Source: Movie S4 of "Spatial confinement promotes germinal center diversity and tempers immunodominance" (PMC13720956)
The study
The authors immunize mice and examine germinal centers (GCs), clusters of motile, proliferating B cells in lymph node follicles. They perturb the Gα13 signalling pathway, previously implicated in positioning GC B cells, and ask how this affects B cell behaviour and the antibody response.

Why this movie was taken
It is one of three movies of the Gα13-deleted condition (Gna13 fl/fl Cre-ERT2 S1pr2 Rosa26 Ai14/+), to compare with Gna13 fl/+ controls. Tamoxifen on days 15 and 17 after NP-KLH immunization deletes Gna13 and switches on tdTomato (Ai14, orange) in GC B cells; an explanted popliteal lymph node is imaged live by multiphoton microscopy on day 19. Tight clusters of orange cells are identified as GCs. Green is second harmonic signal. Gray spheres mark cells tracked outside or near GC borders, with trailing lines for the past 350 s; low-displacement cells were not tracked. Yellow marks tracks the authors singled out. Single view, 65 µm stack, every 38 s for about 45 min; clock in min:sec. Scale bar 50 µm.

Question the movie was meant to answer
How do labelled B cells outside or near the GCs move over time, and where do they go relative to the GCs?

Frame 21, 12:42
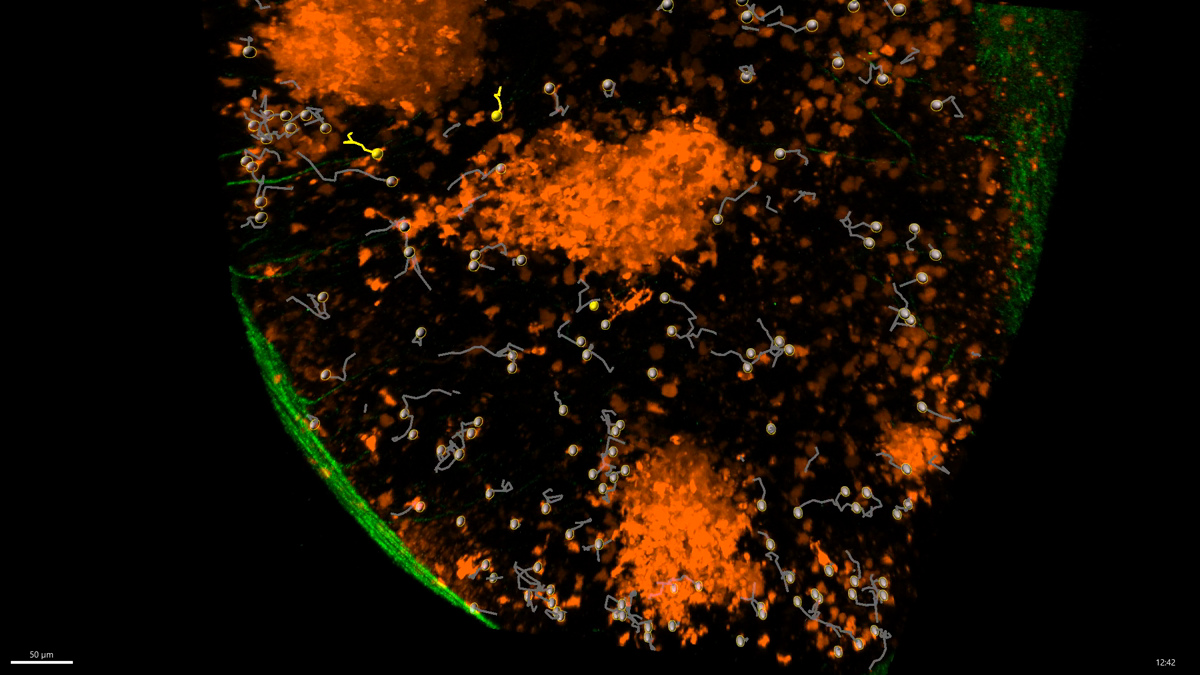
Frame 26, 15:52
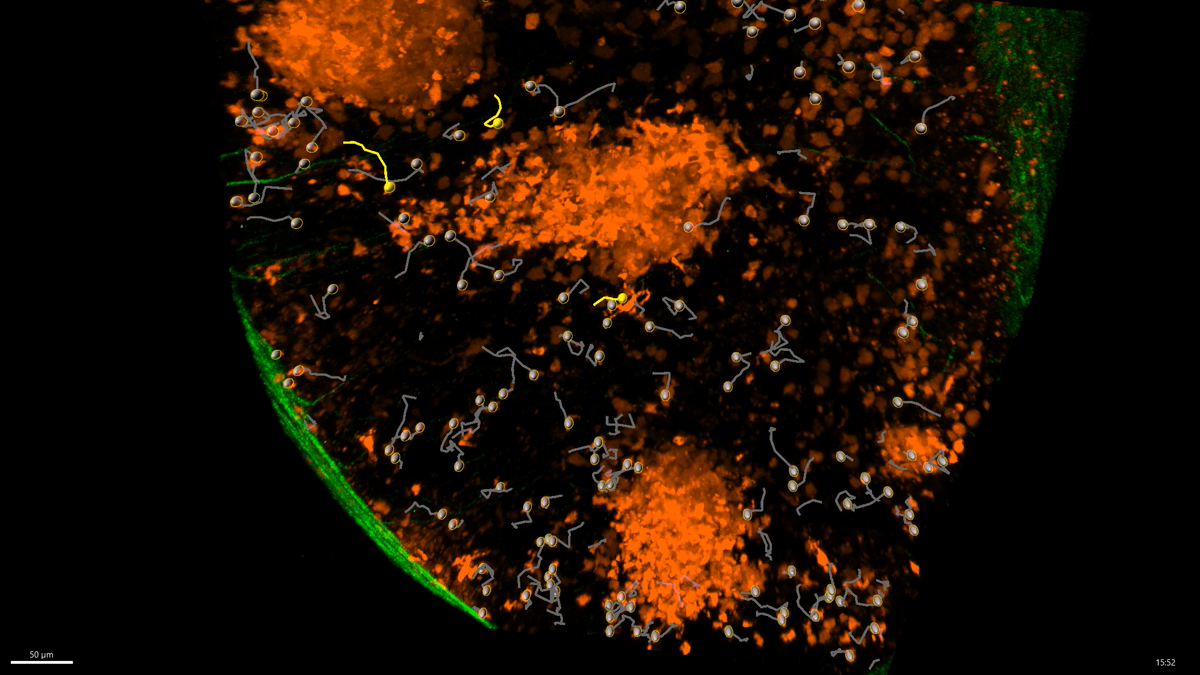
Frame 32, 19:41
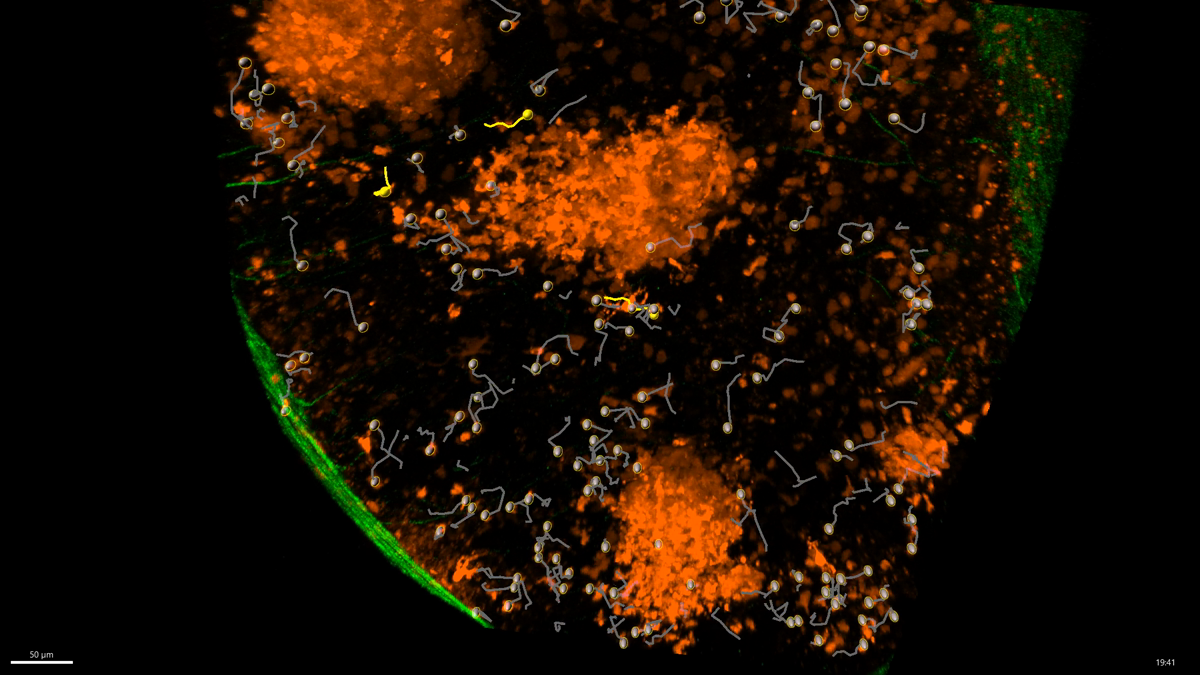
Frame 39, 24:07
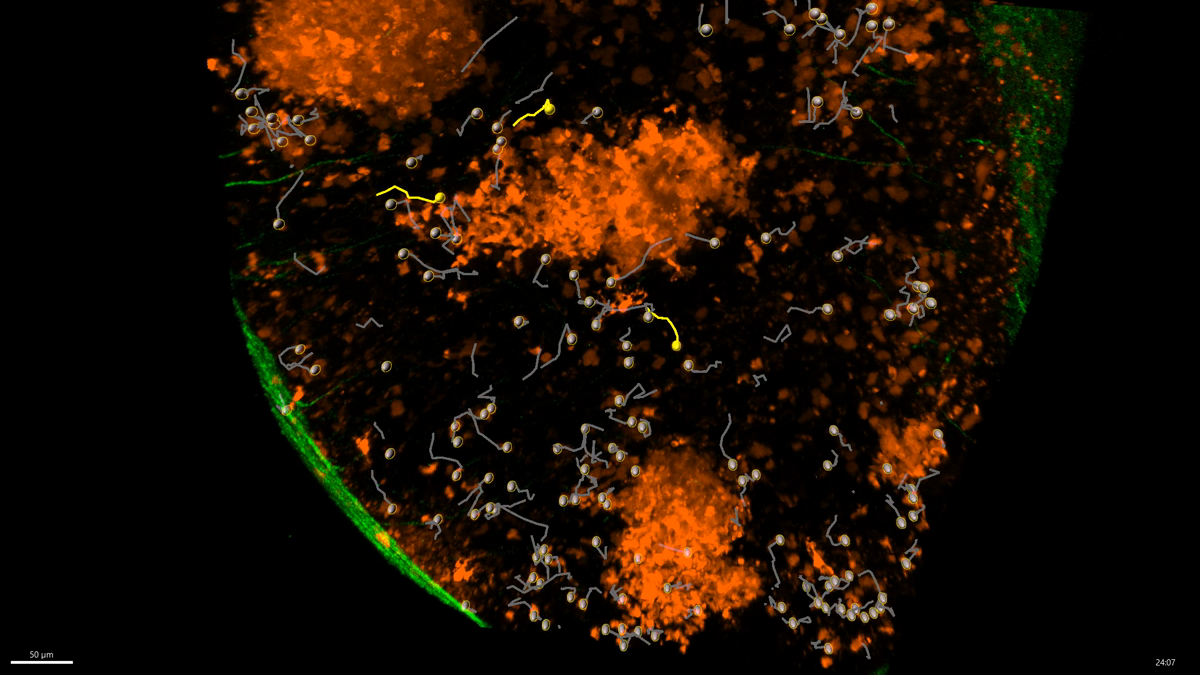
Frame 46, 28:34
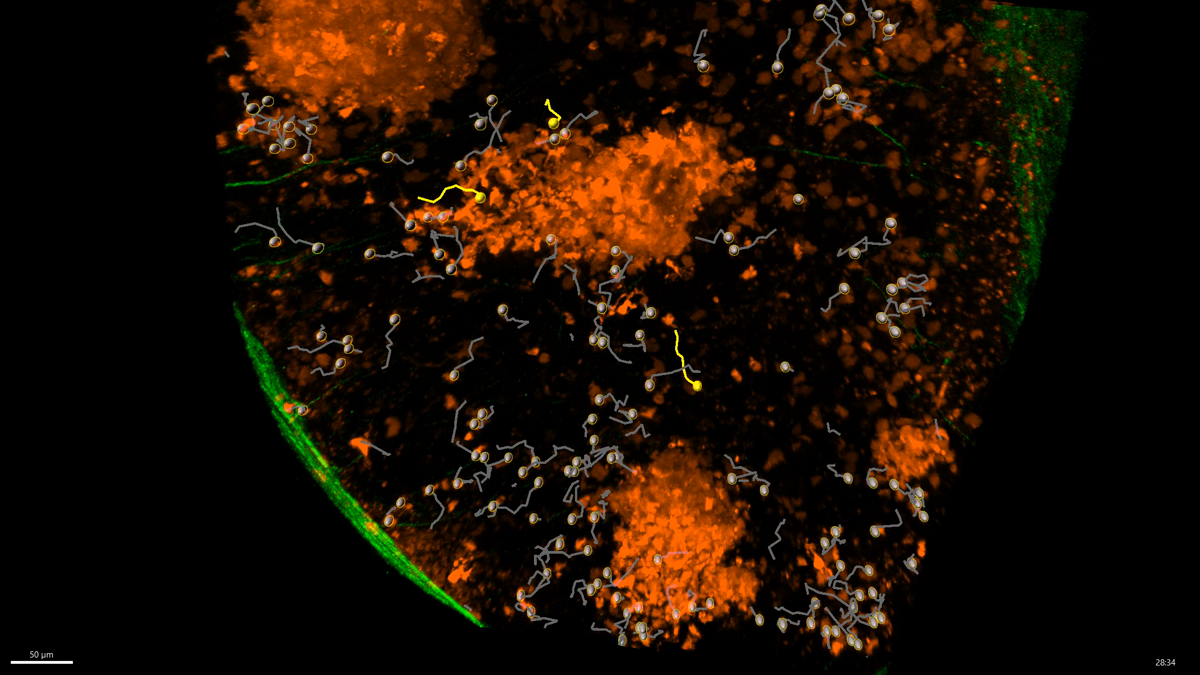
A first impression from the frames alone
Motile cells crowd transiently around one stationary branched cell. Several tracked cells, including the third highlighted one, converge on the branched cell. They slow or circle there for minutes and then disperse. Similar distances from the same GC hold fewer tracked cells. The label suggests a macrophage that has eaten tdTomato-positive B cells, or another branched cell carrying the label. Tingible body macrophages are known to sit still and capture dead B cell fragments, so a stop-over point for live cells outside a GC would be unusual. Possible causes are adhesion, antigen display or a local attractant.

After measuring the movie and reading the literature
Crowd around one branched cell, cause unproven
Once in this movie, marked B cells gather around a stationary branched cell beside a germinal centre; the rise in marked cells is unusually steep, but the visible label does not rise unusually, stays are of ordinary length, and nine other bright branched or elongated cells show no such crowd, so a stop-over is not shown.

The depth of the cells, their contact with the branched cell, and its identity cannot be tested in this projected movie. Everything below concerns one event.

A bright, branched, stationary cell lies 16-35 µm below the central germinal centre. No marked cell is within 25 µm in frames 1-22; about three are there in frames 23-43, and the group thins out by about frame 60. The third highlighted cell passes through and heads for the lower germinal centre. The gathering is visible, though longer than stated.

Some measurements favour something unusual. The step in marked cells is matched at 0 of 105 non-overlapping sites in this movie, at any time, and at 2 of 249 in three other movies. A gathering as large occurs in some window at 4 of 105 sites here, and at none of the 11 closest-matched ones; my first estimate of 12% came from overlapping sites. Cells within 25 µm are slower than those at 25-80 µm (4.8 against 7.6 µm/min, p = 0.001).

Others oppose a stop-over. The visible label, counted without the spheres, rises no more than at 39 of 94 sites; only if every sphere is counted as a cell is the rise rare, 2 of 94. Cells stay no longer than elsewhere: 6 of 16 matched sites have equal or longer stays. Speed does not differ from the distant field (p = 0.34). About half the sphere positions lie on the branched cell's own structure, unmarked labelled bodies were beside it in frames 1-8, and some trails jump across it. Slowness near it could come from spots stuck to processes, which is untested. Nine other bright branched or elongated cells, in S1, S4, S5 and S6, reach at most 1.8 marked cells over their best 21 frames, against 3.1 here, although in unmatched surroundings.

I judge local traffic sharpened by the marking the best explanation (0.65), with real attraction possible (0.18). A macrophage is likely from shape, but that is inference.

The passages and legends read in the source paper treat travel between germinal centres, not this. Its Fig. 1 could not be opened. The nearest opened paper, PMC4574315, shows B cells slowing at antigen-bearing macrophages with contact resolved; stationary tingible body macrophages are known. A live-cell stop-over outside a germinal centre would be new, but one event without depth does not show it. Contact distance and dwell in the raw stack would decide.

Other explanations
1. Real attraction, adhesion or antigen sampling at the branched cell: 0.18. For: steep step (0 of 105 sites), slower motion than neighbours (p = 0.001). Against: ordinary residence, speed equal to the distant field (p = 0.34), no repeat in 9 other bright branched or elongated cells, empty surroundings in frames 15-22 and at the end with the same branched cell present. 

2. Marking artefact as the whole cause (spots on processes, gated tracks): 0.12. For: 47% of positions over fixed structure, straight jumps, visible label not unusual. Against: the yellow cell and others clearly travel in or out; slowing near it could itself be spots stuck to processes, which is untested. 

3. Capture of dying cells by a macrophage: 0.05. For: shape and stillness fit tingible body or mantle macrophages. Against: the yellow cell leaves as a tracked cell and I saw no engulfment in the frames viewed. 

A follicular dendritic or other stromal identity is not excluded.

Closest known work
Nearest: PMC4574315 (opened by keyword). Gp120-specific B cells make repeated transient contacts with gp120-bearing macrophage networks, slow, take antigen, speed up and leave, and accumulate while control B cells do not. Same: motile B cells near fixed branched cells. Differs: naive specific cells, resolved antigen and contact, controls. What would be left as new is such a stop-over by GC B cells outside a GC, which is not shown here. 

PMC7614509 (opened by keyword): stationary tingible body macrophages catch moving dead-cell fragments; dendritic macrophages lie in the mantle outside the GC. Differs: fragments, not live passing cells. 

PMC2276033 (opening only): antigen-bearing tingible body macrophages failed to induce T cell IL-2. PMC13720956 is the source.

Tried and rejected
Two sphere detectors were dropped: one missed dim spheres, one marked trail corners; a template from trail-free frame 1 was used. One script returned nothing and was rerun as checks. My first reading, that the crowd simply fits chance, was narrowed after checks: it rested on overlapping sites, and the step is rarer than chance sites show. That all spheres are spurious was rejected because some tracks travel in and out. Depth from brightness was not attempted.

